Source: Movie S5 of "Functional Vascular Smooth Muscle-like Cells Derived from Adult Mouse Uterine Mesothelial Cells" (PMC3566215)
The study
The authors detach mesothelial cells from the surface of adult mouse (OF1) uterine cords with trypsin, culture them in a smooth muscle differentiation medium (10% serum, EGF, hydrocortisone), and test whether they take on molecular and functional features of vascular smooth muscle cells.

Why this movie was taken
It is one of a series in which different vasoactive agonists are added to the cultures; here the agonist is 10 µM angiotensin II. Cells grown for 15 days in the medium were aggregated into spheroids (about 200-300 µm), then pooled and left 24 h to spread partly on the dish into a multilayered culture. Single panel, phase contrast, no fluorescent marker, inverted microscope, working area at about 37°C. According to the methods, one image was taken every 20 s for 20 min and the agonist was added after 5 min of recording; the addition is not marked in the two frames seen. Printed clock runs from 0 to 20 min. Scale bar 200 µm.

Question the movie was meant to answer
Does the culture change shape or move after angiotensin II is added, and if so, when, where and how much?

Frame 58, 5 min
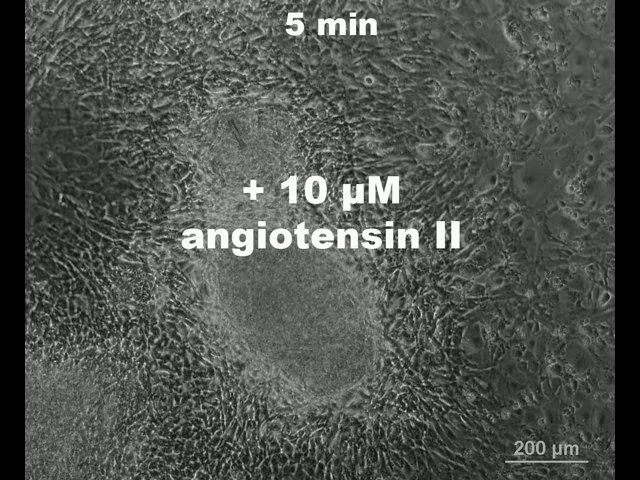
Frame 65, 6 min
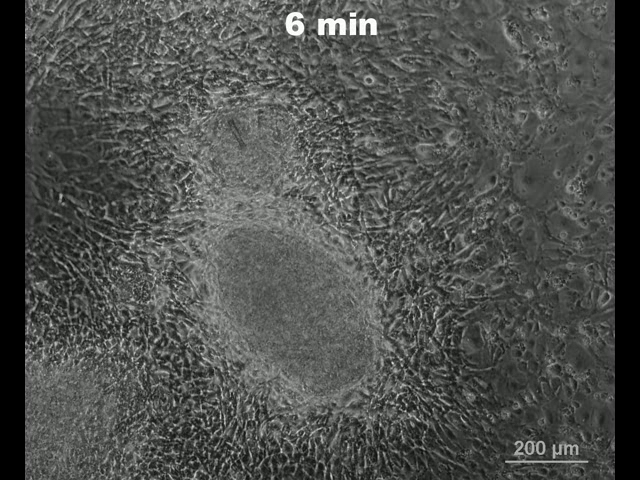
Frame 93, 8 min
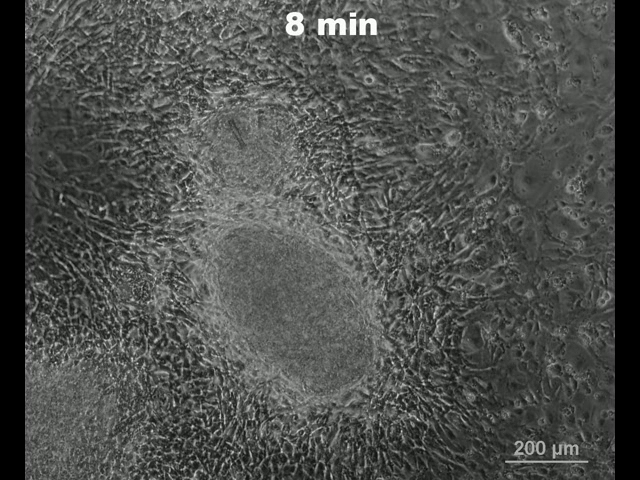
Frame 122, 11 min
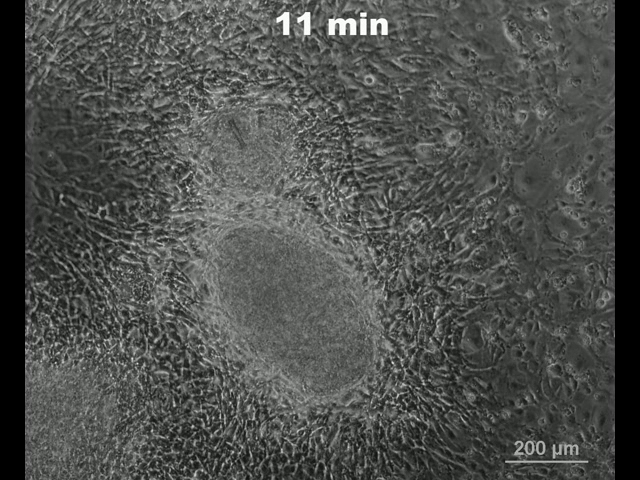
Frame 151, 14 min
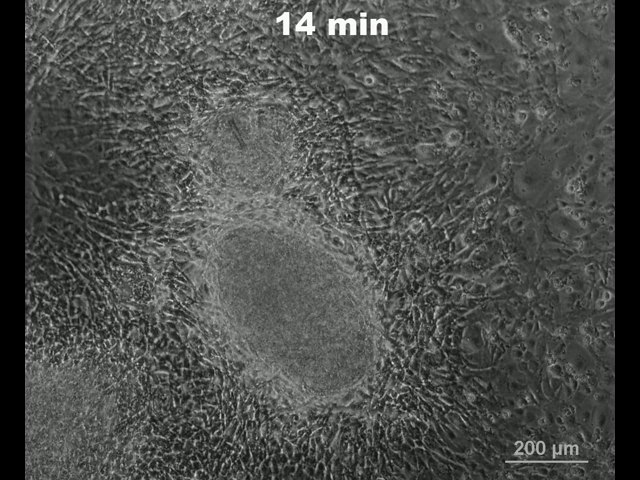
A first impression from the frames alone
Angiotensin II is followed by a weak, converging contraction of the attached sheet that peaks and fades while the agonist is probably still present. Seen: the sheet deformed by no more than about 0.3 µm before addition. Cells then move toward several mounds in opposite directions, starting within about 20-40 s, reaching about 1.3-1.7 µm (3 µm at most) at 10-11 min on the clock, with about two thirds left at 20 min. By eye the culture looks still, so it could easily be scored as a non-responder. Established: AT1 receptors desensitize within minutes at high agonist. Inference: former mesothelial cells have a coupled but sparse angiotensin pathway, since sister cultures given other agonists moved several times farther. The onset also coincides with stirring of the medium, so a mechanical or thermal response to the addition remains possible.

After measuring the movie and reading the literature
Weak angiotensin contraction that peaks, then partly relaxes
In the one culture filmed with angiotensin II, the sheet of muscle-like cells pulls inward toward two of three cell clumps by only one or two micrometres, peaks about six minutes after addition and then partly lets go; why it lets go was not tested.

No vehicle, losartan, second-dose or replicate angiotensin movie is available, so what follows is a description of one culture (1 of 1) and its cause is untested.

The first reader said that angiotensin II makes this apparently still culture contract weakly and that the contraction then fades. Both parts are there. Tracking 345 windows against the last image before addition, I found 0.13 µm rms of deformation shortly before addition (32), with injected sub-pixel shifts recovered accurately (17). A coherent pattern appears within about 40 s of the caption (23) and reaches a 90th percentile of 1.94 µm at 11 min (17). The sheet moves inward around two of three mounds; the large mound only shifts (32).

The strength of that pattern falls to 0.62 of its 11 min value by 20 min (bootstrap 0.55-0.73; 17), in 15 of 20 field blocks (23). The far upper left and the four right-edge blocks do not fade. Total displacement hardly falls, because 0.69 µm of unrelated slow motion replaces the part that reverses (32). An abrupt drop in the lower-left corner near 16-17 min may be a tracking slip and could enlarge the fade there (16).

Sister movies help but are single cultures. With both endothelin receptors blocked, adding endothelin gave a rigid jolt (11) but 4-5 times less deformation (17), which argues against stirring. The Methods name media-alone additions as the no-contraction reference, not shown (20). Of four other responding movies, only vasopressin fades, mildly (0.89); endothelin-1, KCl and BQ-123 plus endothelin keep growing (17). The last is not a matched weak response, since it reaches 6.13 µm by the end.

The likeliest reading is an agonist-driven contraction (about 88%) whose receptor desensitizes (about 55%, inference). Contractile slip, peptide loss, drift and active relaxation share the rest. Endothelin signalling can also desensitize (31), so the contrast is not clean, and the paper's example angiotensin calcium trace shows a slow low rise without clear decay in three minutes (19).

The paper already reports the weak response: 'very weak' in text (12), -/+ from six cultures in Figure 7 (13), weak calcium rises in Figure 6 (19). I found no time course there. The nearest paper I opened shows rat artery contraction to angiotensin peaking within 4 min and rapidly declining (39); tachyphylaxis is reviewed (28). What remains new is the same shape, slower and weak, in one culture of mesothelium-derived cells. I call it a new case of a known kind, of modest interest.

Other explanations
For the onset: stirring, thermal or addition response, about 10%. For: coincides with addition of about 100 µl; S6 shows a rigid jolt (11). Against: S6 deformation 4-5 times smaller (17); media-alone additions described as not contracting (20).
For the fade:
1. Drift, focus or magnification, about 8%. For: slow motion of similar size exists, 0.69 µm residual in S5 and 0.35 µm rms change in S6 (32). Against: fade anti-aligns with the response (cos -0.51; S6 +0.13) and not strongly with pre-addition drift (-0.24) (32); survives affine removal (17); focus stable (11).
2. Agonist loss by peptidases or dilution of a local bolus, about 13%. Against: 10 µM is far above the nanomolar working range (established). A bolus is not excluded.
3. Contractile slip, adhesion creep or exhaustion, about 14%. Against: ET-1 and KCl cultures keep contracting (17), but these are other cultures.
4. Active relaxation (AT2/NO, prostanoids), about 5%, untested. Other, about 5%.

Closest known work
Nearest: PMC4285114 (passages opened, 39): Ang II contraction of rat tail and mesenteric artery peaks within 4 min, then rapidly declines. Same shape; native artery, faster. What is left as new is only the same shape, slower and weak, in one culture of mesothelium-derived cells.
PMC3566215 (source; passages, Figs 6, 7 and Table S4 opened): reports very weak contraction, not its time course.
PMC11719566 (passages opened, 28): review of AT1 tachyphylaxis; same proposed mechanism, other cells.
PMC5897024 (passages opened, 36): human pulmonary artery muscle cells, limited non-significant Ang II response, clear ET-1 response; impedance assay.
PMC9818396 (passages opened, 38): time-lapse contraction of VSMC spheroids to ET-1; Ang II mentioned for calcium only.
PMC6449838 (passage opened, 30): hiPSC-derived SMC, calcium release to Ang II; no contraction fade in the passage read.
PMC4525080 (passages opened, 31): arrestin-dependent desensitization to UTP and ET-1 in arteries.
Opened without a useful match: PMC3485205 (29), PMC12190482 (37).

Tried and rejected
Total displacement as the fade measure: it mixes response with slow unrelated motion and hides most of the fade (32). Convergence on the large mound: not found (32). Drift, focus and global scaling as sole cause: tested, not supported (11, 17, 32). S8 as a matched weak control: weakened, since it grows to p90 6.13 µm, and its growth is smaller after affine removal (1.32 at 11 min to 1.55 at 20 min) (17). Late S1, S2, S4 and S8 values are less certain because large motions exceed the windows, so ratios use windows passing a continuity filter (17). The caption mask in a check was over-wide, leaving 45 windows for onset. S6 before about 1.3 min is contaminated by its caption (14), and it still creeps to p90 0.81 µm at 20 min (17).

